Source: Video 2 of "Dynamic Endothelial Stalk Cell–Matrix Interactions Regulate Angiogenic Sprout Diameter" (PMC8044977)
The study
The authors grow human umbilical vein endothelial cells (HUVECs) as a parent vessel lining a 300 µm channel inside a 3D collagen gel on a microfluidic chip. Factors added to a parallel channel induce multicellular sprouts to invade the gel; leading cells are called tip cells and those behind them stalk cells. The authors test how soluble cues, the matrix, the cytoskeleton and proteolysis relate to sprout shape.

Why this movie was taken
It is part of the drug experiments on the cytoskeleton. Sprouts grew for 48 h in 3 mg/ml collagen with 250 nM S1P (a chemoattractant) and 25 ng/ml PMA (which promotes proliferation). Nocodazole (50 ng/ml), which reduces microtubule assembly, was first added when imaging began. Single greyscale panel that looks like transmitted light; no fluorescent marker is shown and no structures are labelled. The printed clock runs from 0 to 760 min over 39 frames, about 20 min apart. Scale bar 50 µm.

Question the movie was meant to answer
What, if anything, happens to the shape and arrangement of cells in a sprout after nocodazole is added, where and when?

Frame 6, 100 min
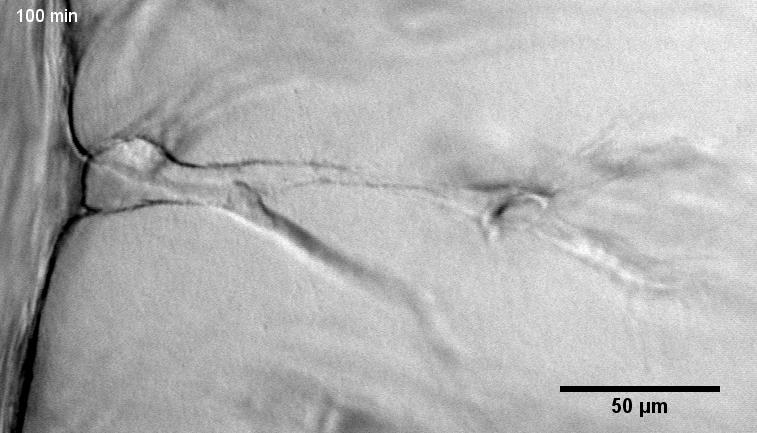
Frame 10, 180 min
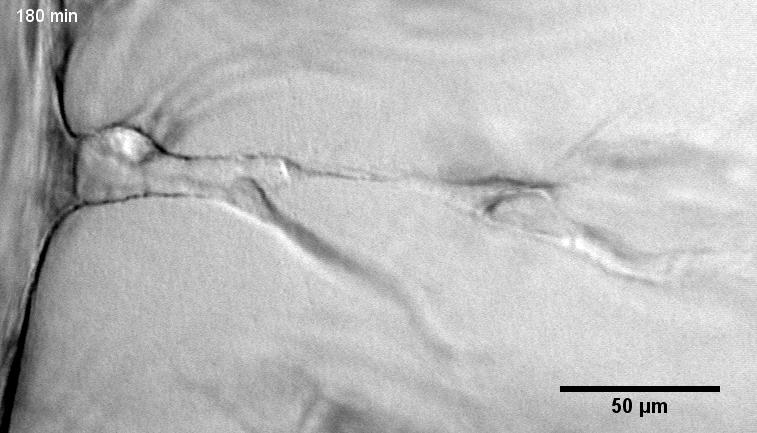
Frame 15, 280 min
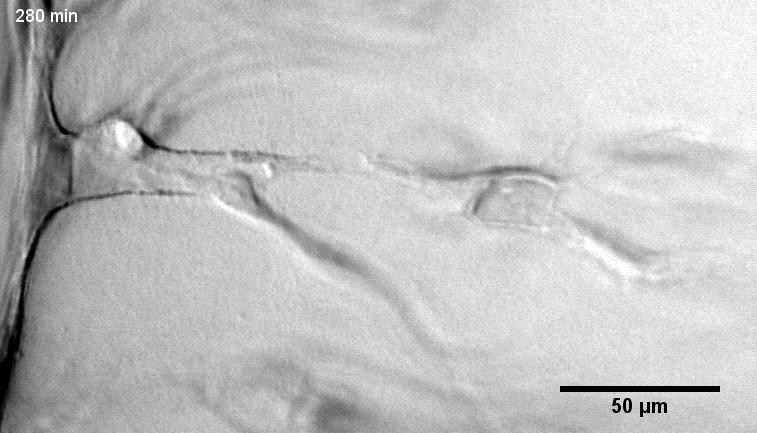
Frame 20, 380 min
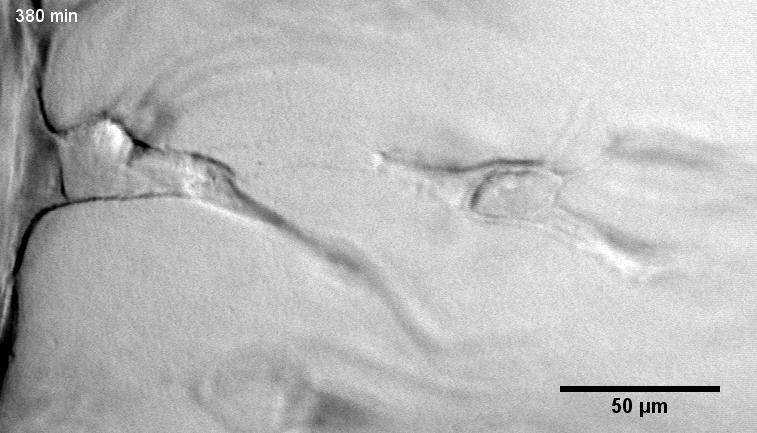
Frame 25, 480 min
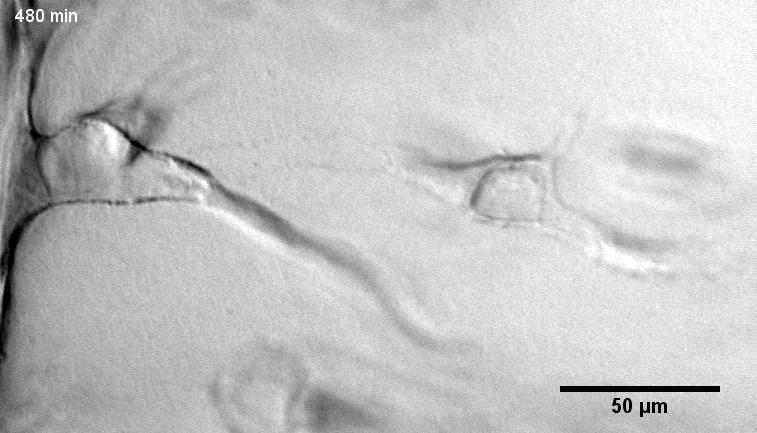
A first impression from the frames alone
A septum-like border forms across the sprout mouth, reverses its curvature, then seems to open from its upper corner and end as a wedge on the lower margin. Seen: a line sharpens across the mouth from about 60-100 min. It stands nearly straight for hours, bows toward the vessel at 480 min, then bows into the base at 520-580 min with a darker body behind it. At 600-660 min the upper mouth no longer shows a border and only an oblique line at the lower corner remains, which becomes a wedge by 700 min. Inference: the line may be one thin cell sheet closing the base, whose curvature reports which side pushes harder and which finally lets go on one side. If the clear base is a lumen or fluid space, this would be temporary closure and reopening of a sprout, separate from extension retraction. Alternatives are a lining cell crawling over the mouth, or two unrelated edges. Internal borders also shift in an undrugged sprout of the study, so a drug effect is not implied.

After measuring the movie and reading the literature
Border across sprout mouth releases on one side
In one drug-treated vessel sprout a thin border spans the opening for about seven hours, then a smooth dark cell-like body is seen free of the upper corner and later lies flat on the lower side; one undrugged sprout shows a similar border coming loose, so this is probably ordinary rearrangement of cell edges and not a pressure-loaded wall.

This is one border in one sprout, with no label and one plane, so cell identity, a lumen and a drug effect are all untested.

At the start the boundary between dark vessel wall and pale sprout base is diffuse. From 60 min, and sharply by 100 min, a thin dark line crosses the mouth and stays for about seven hours. It is real: the edge step is 55-97 grey levels in 27 of 27 frames, and no frames are repeated.

The first reader's sequence is largely right, with two corrections. First, the bow toward the vessel at 480 min, about -1 um, is within the earlier scatter of -1.6 to +1.0 um; the later bow into the sprout, +1.2 to +2.1 um in 4 of 4 frames from 520 to 580 min, is not. Second, the upper corner is free by 540 min, an hour or more earlier than stated: in 3 of 3 enlarged frames a pale band separates it from a smooth dark dome joined to the lower corner. The dome lowers, an oblique bar is seen at 640-660 min, and a wedge lies on the lower margin at the end.

This weakens the idea of a membrane gauging pressure between two closed spaces. Three of the four inward-bowed frames already have a free upper end, and base height shows no step at release. The leading reading is a parent-wall cell whose edge bridges the mouth, loses its upper hold, rounds up and settles below. The test of continuity was mixed: the lower end stays in place through 500-540 min, but the middle and top jump about 2 um, more than in most or all earlier steps. Two overlapping cells in different planes therefore remain a serious rival. Two automatic gap metrics also failed to register the release; it rests on direct viewing and column profiles.

The undrugged sprout of Video 1 is a useful comparison: its curved mouth border loses its lower end by 80 min and then lies along the upper margin. The podophyllotoxin sprout has no such border while intact. So 1 of 2 other movies repeats it, and the drug is not required. A contribution is possible, since nocodazole destabilises HUVEC junctions, but not shown.

The paper describes this movie as collective retraction after loss of tip contact; Fig 6 does not show the event, and Fig 4B shows the control border without comment. Clearing of cell-cell interfaces and one-sided contact loss are known in zebrafish. What remains is a small new instance at a chip sprout mouth.

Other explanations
(a) Different structures at 100, 480-500 and 540-640 min (a lining cell arriving from another plane, plus focus change): about 25%. For: jumps of the middle and top at frames 26-28, doubled edges, abrupt dark body at 600-620 min. Against: steady lower end.
(b) Sealed septum reporting pressure, then reopening to the lumen: about 10%. For: spans corner to corner in this plane; smooth bow. Against: 3 of the 4 inward-bowed frames already have a free upper end; no step in base height at release; the early bow is within scatter. No tracer.
(c) Pure optical artefact: under 5%. Against: step over 50 grey levels in 27 of 27 frames.
(d) Nocodazole (contraction or weaker junctions) as the trigger: compatible with the leading reading and with (a), so not in the sum. Against specificity: a comparable release in the one undrugged movie. No vehicle movie of this field.

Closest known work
Nearest: PMC11564304 (opened, passages): in zebrafish, oscillating junction contraction straightens cell-cell interfaces and removes excess ones so luminal spaces join. Same: interfaces between endothelial cells straighten and clear. Different: labelled, in vivo, anastomosis, no drug on microtubules.
PMC4401649 (opened, passages): pruning; a bridging cell loses one of two contacts and joins the opposite parent vessel. Same: one-sided contact loss. Different: vessel segment, in vivo.
PMC8380458 (opened, passages): Rasip1; luminal compartments form and collapse at cell interfaces. Different: no sprout mouth.
PMC10059686 (opened, passages): nocodazole (10 uM, 20 min) destabilises HUVEC junctions; SUN1-depleted sprouts retract. Different: no mouth border.
PMC8044977 (opened): source paper, same movie; reports retraction only.
PMC4401640 and PMC7339229: search results only, not opened.
Left as new: only the sighting of such a border at the mouth of a chip sprout and its one-sided release, in one sprout (plus one comparable undrugged case).

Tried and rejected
Two automatic gap measures (strip between corner and edge; bottleneck brightness through the mouth) do not separate frames 24-27 from 28-33 and miss the gap visible at 540 min; discarded, and counted as not supporting release. A least-cost dark path detoured through the dark wall; discarded. A first base-height series jumped when its columns changed; replaced. Drift estimates differ by up to 17 px, so no border speed relative to the gel is claimed. Video 1 traces after about 60 min follow other structures; only 0-20 min values (sagitta 11-16 px on 112-117 px chords) are used. The identity test supports continuity of the lower end only.

